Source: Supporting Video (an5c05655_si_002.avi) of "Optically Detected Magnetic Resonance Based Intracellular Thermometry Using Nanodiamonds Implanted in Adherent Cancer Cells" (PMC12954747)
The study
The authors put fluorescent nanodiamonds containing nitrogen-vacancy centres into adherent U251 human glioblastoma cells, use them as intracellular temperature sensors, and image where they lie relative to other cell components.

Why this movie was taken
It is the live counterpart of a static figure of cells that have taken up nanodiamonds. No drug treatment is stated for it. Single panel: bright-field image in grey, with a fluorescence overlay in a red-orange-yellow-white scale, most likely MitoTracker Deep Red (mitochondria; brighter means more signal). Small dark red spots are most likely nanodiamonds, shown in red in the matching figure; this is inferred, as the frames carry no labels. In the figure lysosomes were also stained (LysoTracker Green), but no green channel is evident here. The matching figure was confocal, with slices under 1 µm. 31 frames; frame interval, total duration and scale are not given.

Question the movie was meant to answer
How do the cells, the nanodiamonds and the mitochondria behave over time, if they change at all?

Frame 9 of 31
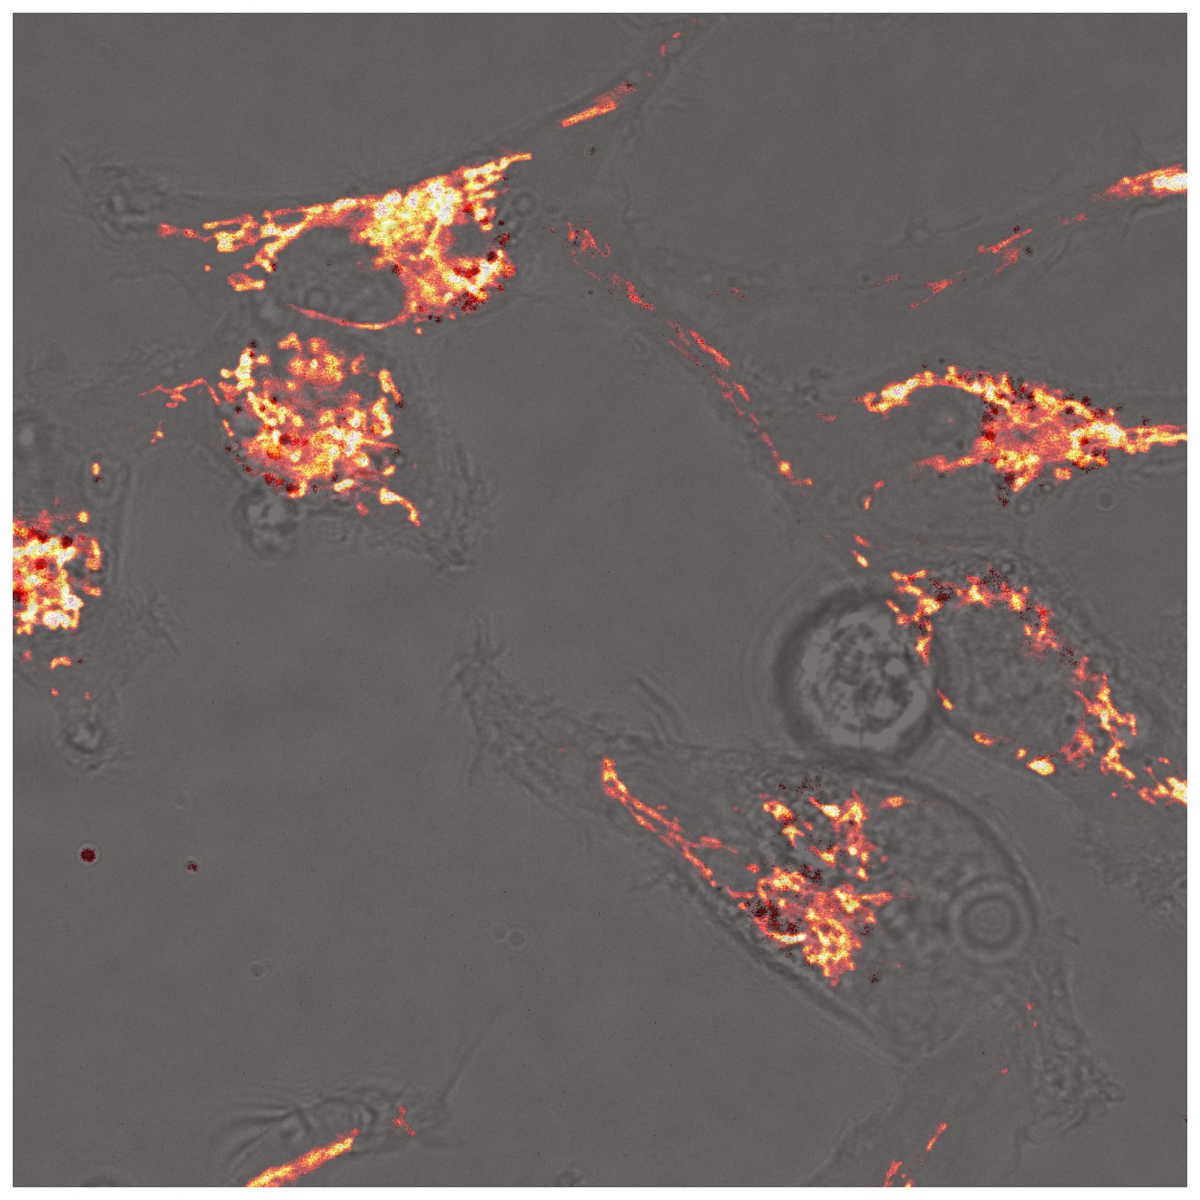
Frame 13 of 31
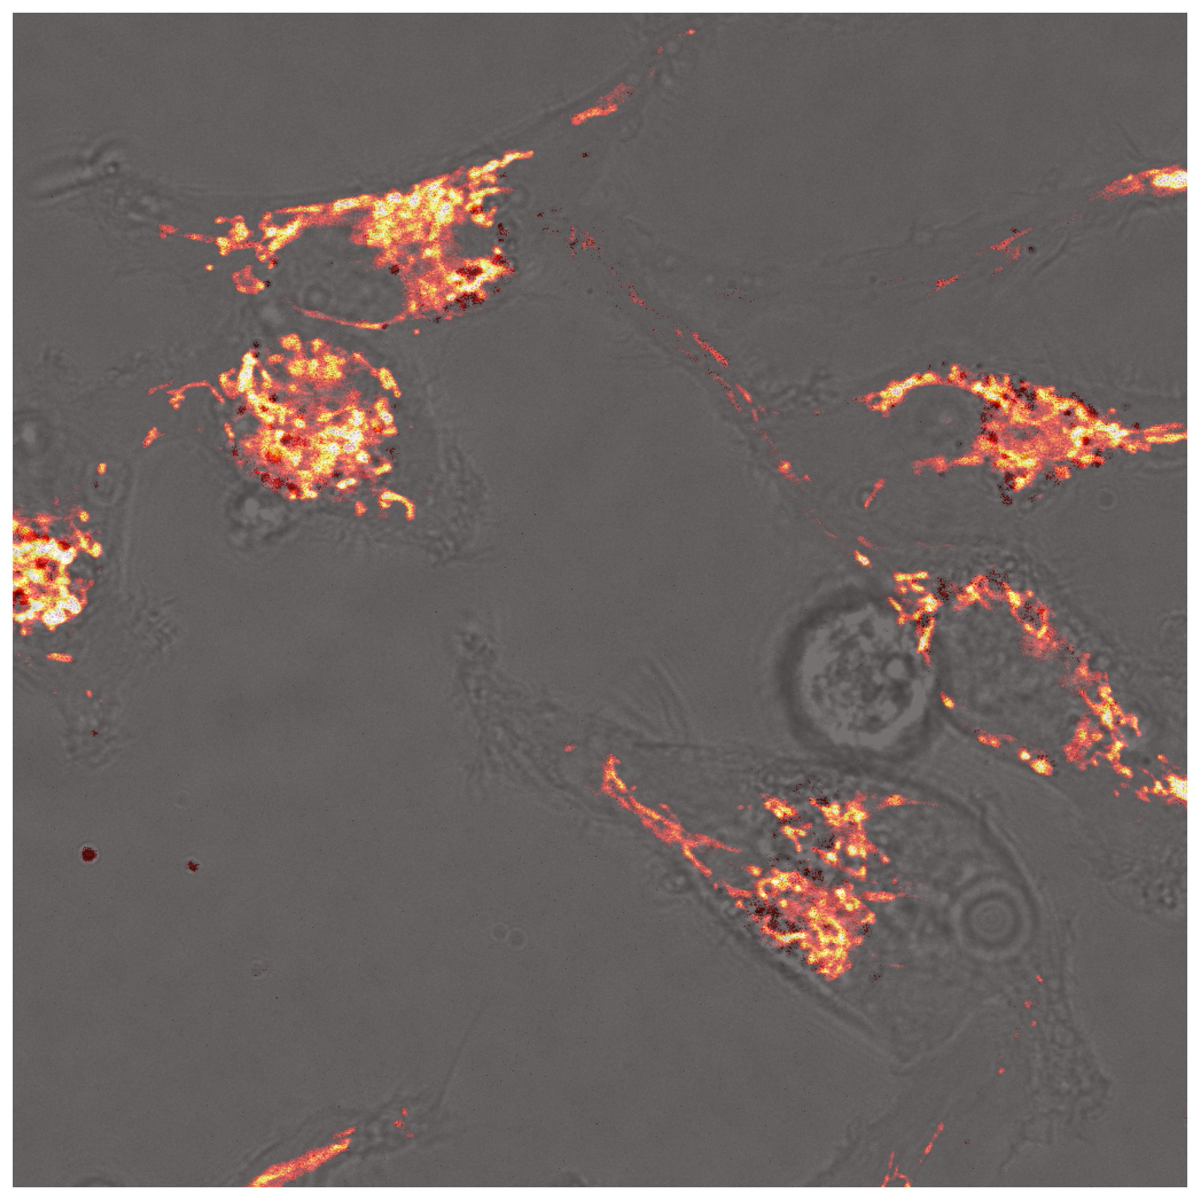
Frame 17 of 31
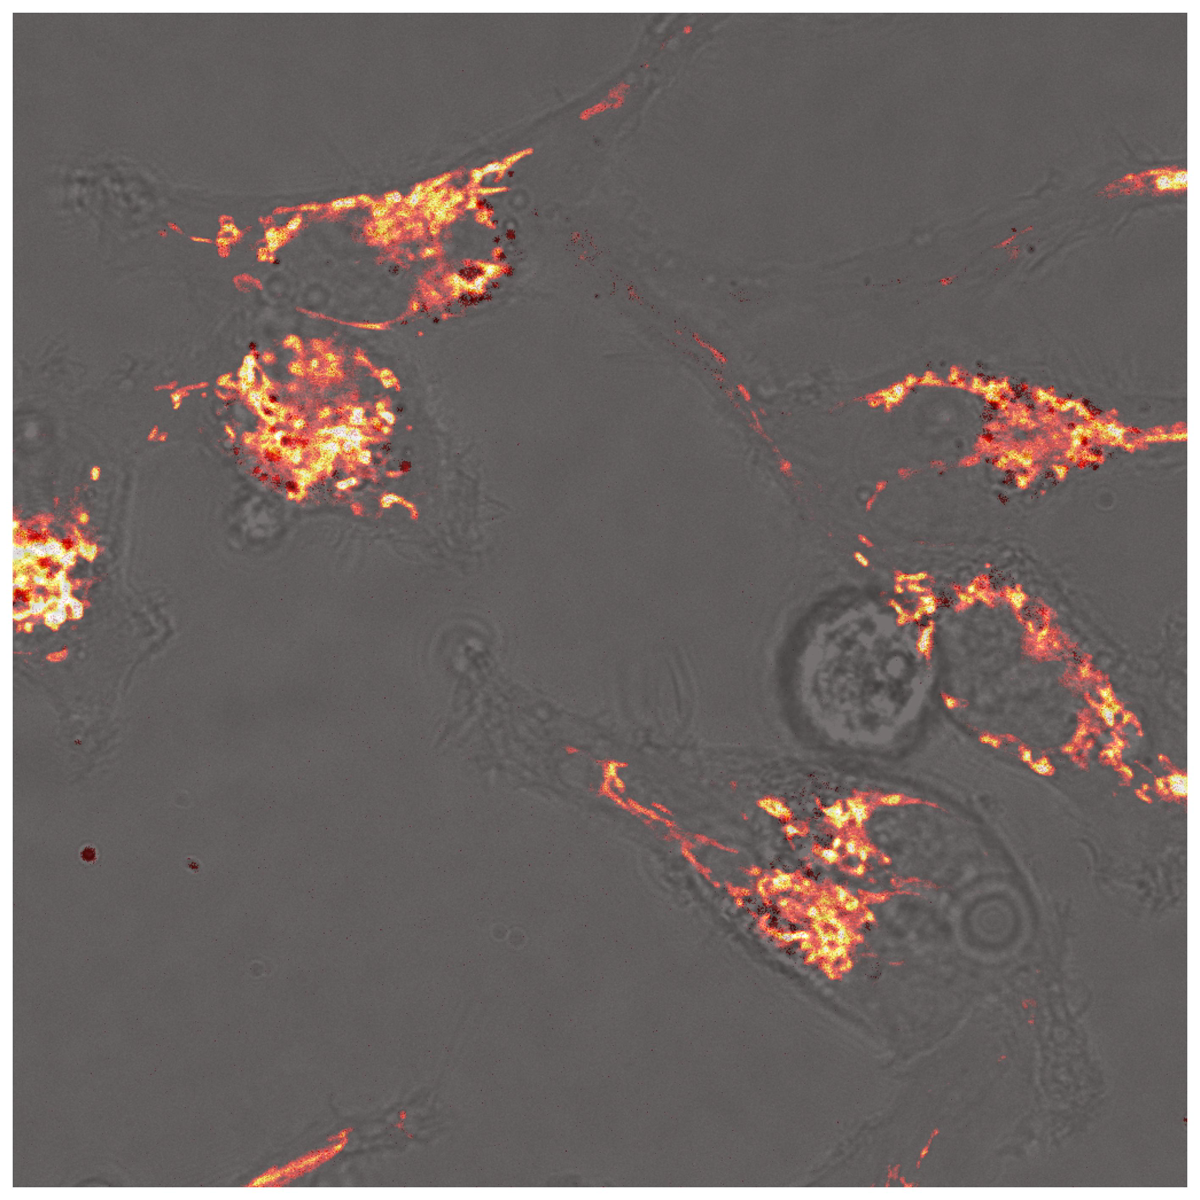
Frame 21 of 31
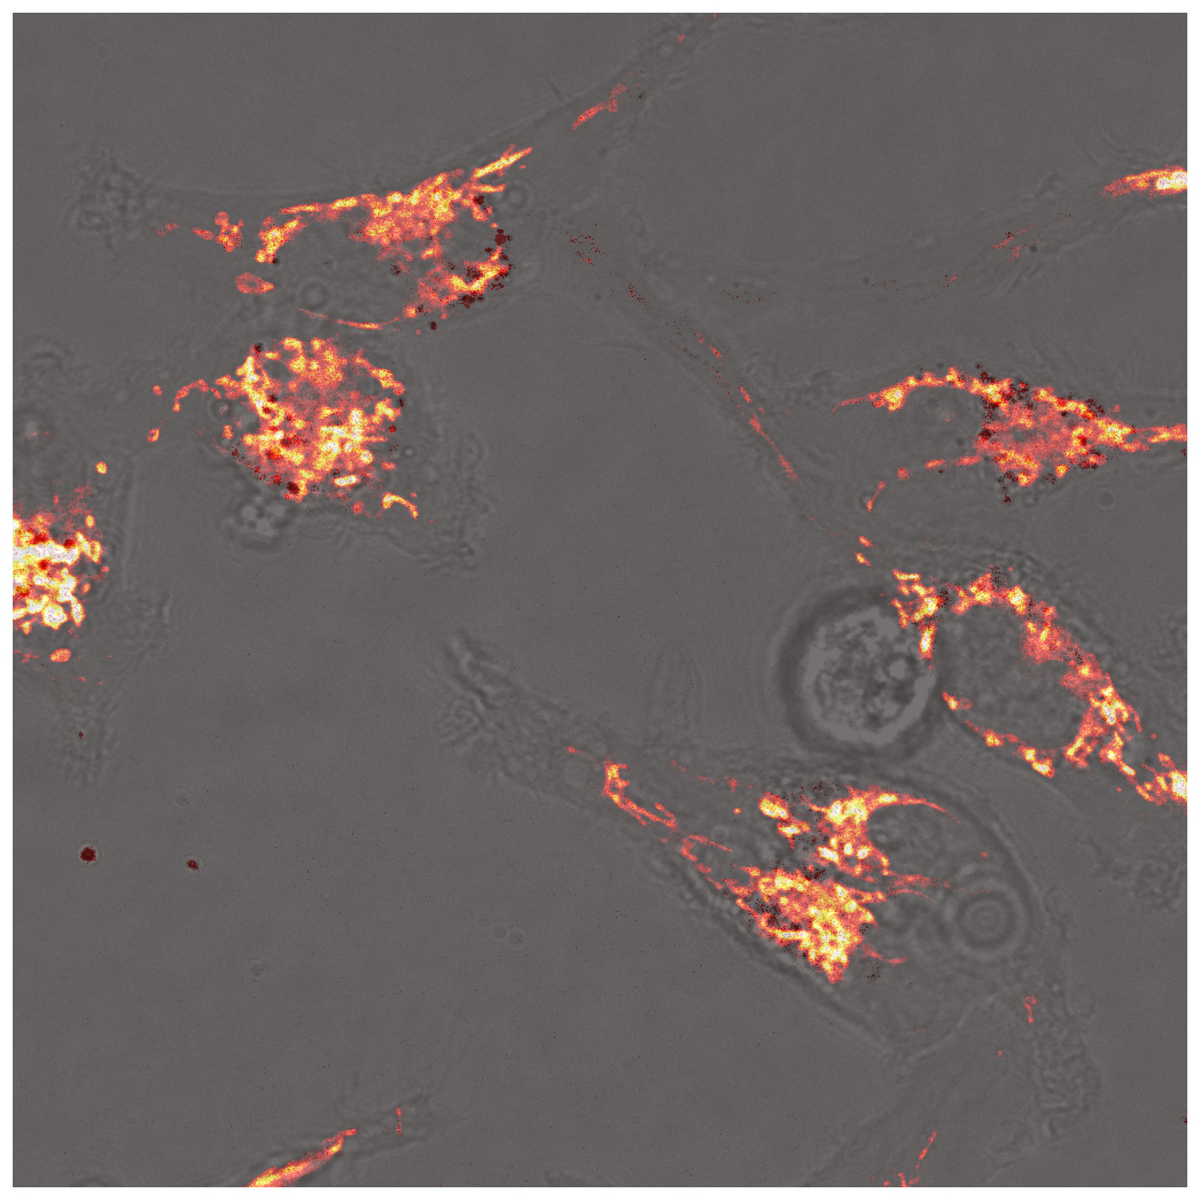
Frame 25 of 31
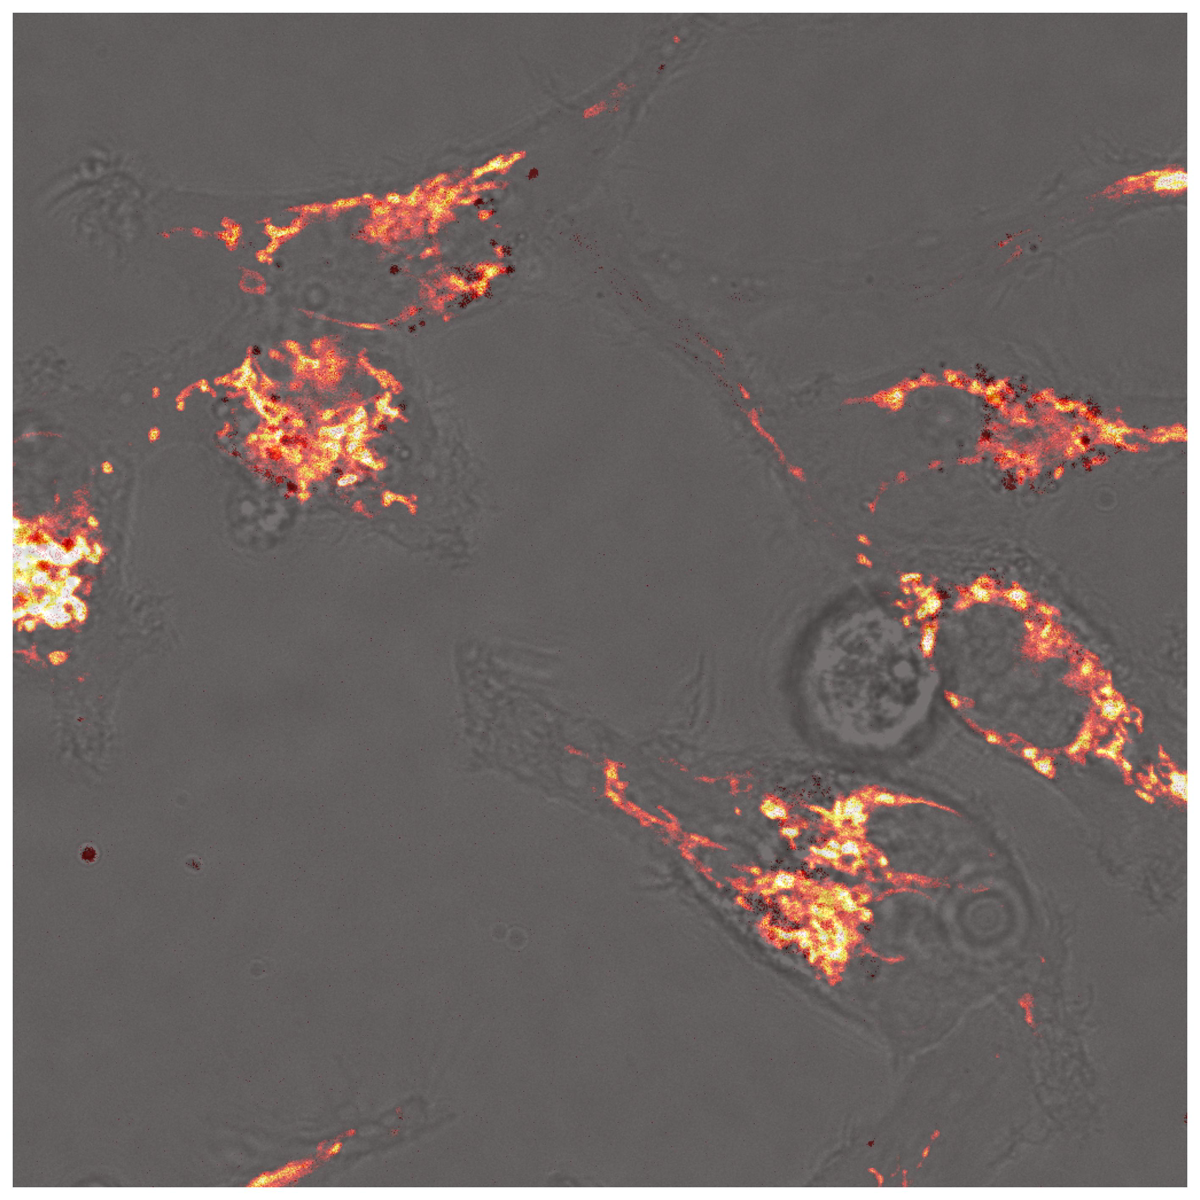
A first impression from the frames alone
A solid mitochondrial piece becomes a closed ring in the cell that then fades most. Frames: through about frame 9 this mitochondrion is a solid short piece. At 10-11 it looks bent or faint, and from 12 it is a ring with a dark centre that flattens, reopens and persists to 31. The neighbouring outer cluster also looks looped around 16-19. Established knowledge: ring ('donut') mitochondria often form under depolarisation, oxidative stress or osmotic change, by a curled tubule self-fusing or swelling. Inference: the ring appears before most of this cell body's MitoTracker loss, so it may be an early single-organelle sign of stress rather than routine bending. A tubule loop seen end-on, or dye lost from the matrix centre of a swollen organelle, could look the same.

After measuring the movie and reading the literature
One mitochondrion opens into a ring while fading
In one glioblastoma cell, one mitochondrion shaped like a blob with a tail, its centre already slightly dim, opened into a clear ring about a minute into the movie while it and its cell lost dye relative to other cells; the shape is known from stressed mitochondria, but one organelle in one optical slice cannot show that stress caused it.

The tests that would settle cause are missing: no z-stack, no potential-independent marker, no raw intensities and no second movie. What follows rests on one organelle in one of six measured cell regions.

That organelle lies beside the nucleus of the elongated cell, facing the rounder cell. Until frame 9 it is a bulb with a bright tail rather than a plain solid rod, with a measurable but shallow dip in its centre at frames 7-9. At 10-11 only a three-pointed remnant is seen. From frame 12, about 66 s into a 3-minute recording, it has a clear hole. The outline is closed at 12-15 and 18-22 and gapped at 16-17, and a faint broken annulus remains at 31. Its footprint is 574 px at frame 8 and 585 at frame 14, so it does not balloon. I tested whether fading alone would reveal a hole: dimming frames 1-9 did so in 1 of 27 trials, while three real ring frames scored clearly. The opening is thus real, and the first reader was right about its timing.

The stress reading is not settled. The cell fades most of the six regions, to 0.43 of its start, while the others reach 0.83 to 2.16. But the signal is mean-normalised, so these are relative changes. The ring comes before most cell-body loss, yet by frame 12 the organelle was already at 0.61 and the far end at 0.66. It is not a sign ahead of local dye loss. A count of holes found none late in the fading cell and 1.2-1.6 per frame in two cells that gained; the detector was weak, but this does not support the idea that rings mark fading.

I first suspected vertical motion together with a nanodiamond particle that reaches the tail at 11-13. The test went against it: bead defocus and the ring's missing arc did not correlate (-0.18, p 0.50). Nor is contact special, since 81% of 704 particle detections lie within 3 px of mitochondria, and the bead sits 9-15 px away at 15-17. Movement through the slice remains plausible but untested.

Bulb-and-tail mitochondria that look like rings within minutes are described after CCCP, and most are dented spheres rather than true rings. The source paper mentions rearranging mitochondria, not rings; Figure 2 shows only a static map, and the other figures show no mitochondrial images.

Verdict: a real ring opening, partly misread at its start, of a known shape, with cause unknown. Three-dimensional, unnormalised imaging with a matrix protein would decide.

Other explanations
Treated as exclusive with the best explanation.
1. Stress or depolarisation-driven rounding: about 35%. For: this cell loses dye relative to the other 5 regions; the organelle and the far end dim before the perinuclear region; bulb-with-tail to ring within minutes matches CCCP-treated cells. Against: no drug stated, 1 organelle, no ballooning of footprint, ring not earlier than its own dimming, relative display.
2. Self-fusion of a tubule into a true donut: about 8%. For: closed outline at 12-15 and 18-22. Against: no two free ends seen meeting; a dim centre came first (7-9).
3. Swelling: about 4%. Against: footprint 574, 585, 532 px.
4. Display artefact alone: about 3%. For: clipped, normalised scale with a floor. Against: dimming reproduced a hole in only 1 of 27 trials.
Possible add-on: a nanodiamond particle pulls the organelle. For: a particle reaches the tail at 11-13. Against: 81% of 704 particle detections (11 sampled frames, repeats of the same particles) lie within 3 px of mitochondria, so contact is ordinary; the bead is 9-15 px away at 15-17 and 9 px at 31; no defocus correlation; a dark particle was already near the tail in 1, 3 and 4.

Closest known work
Nearest, opened: PMC5762872 (passages). After CCCP, tubules become ring-looking within minutes, often a bulb with a shortening tail, without fusion or fission; most lack a through-hole and 47% are vase-shaped. Same: bulb-and-tail geometry, weak centre, speed. Different: uncoupler, many mitochondria, growing diameter; here no stated drug, one organelle, nearly constant footprint. Left as new: only an instance in a nanodiamond-loaded U251 cell without stated uncoupler.
PMC6009383 (opened, abstract-length text): laser plus CMXRos depolarises mitochondria; other dye, deliberate irradiation, no ring in the text seen.
PMC8361836 (opened, passages): MitoTracker Deep Red inhibits respiration at high nanomolar dose; no ring in the passages; dose here unknown.
PMC8429648 (search result only): lysosomes at division sites; fission, not ring opening.
PMC10624822 (search result only): donut mitochondria in ageing worms.

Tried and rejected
Drift and repeated frames: not found. Display dimming alone: failed in 26 of 27 trials. Vertical tilt with the bead: no correlation over 17 frames. Particle contact as special: rejected by the 81% baseline. First segmentation failed from a wrong start position, replaced in a check. Radial core/rim ratio before frame 13 is unreliable because of neighbour and tail. Hole count over 6 regions: late frames 0.0 per frame in the fading cell, 1.2 and 1.6 in two that gained; this went against rings being specific to fading, but the detector missed the faint target late and picked gaps in dense networks, so it decides little. Automatic bead tracking jumped; positions were seeded by hand.

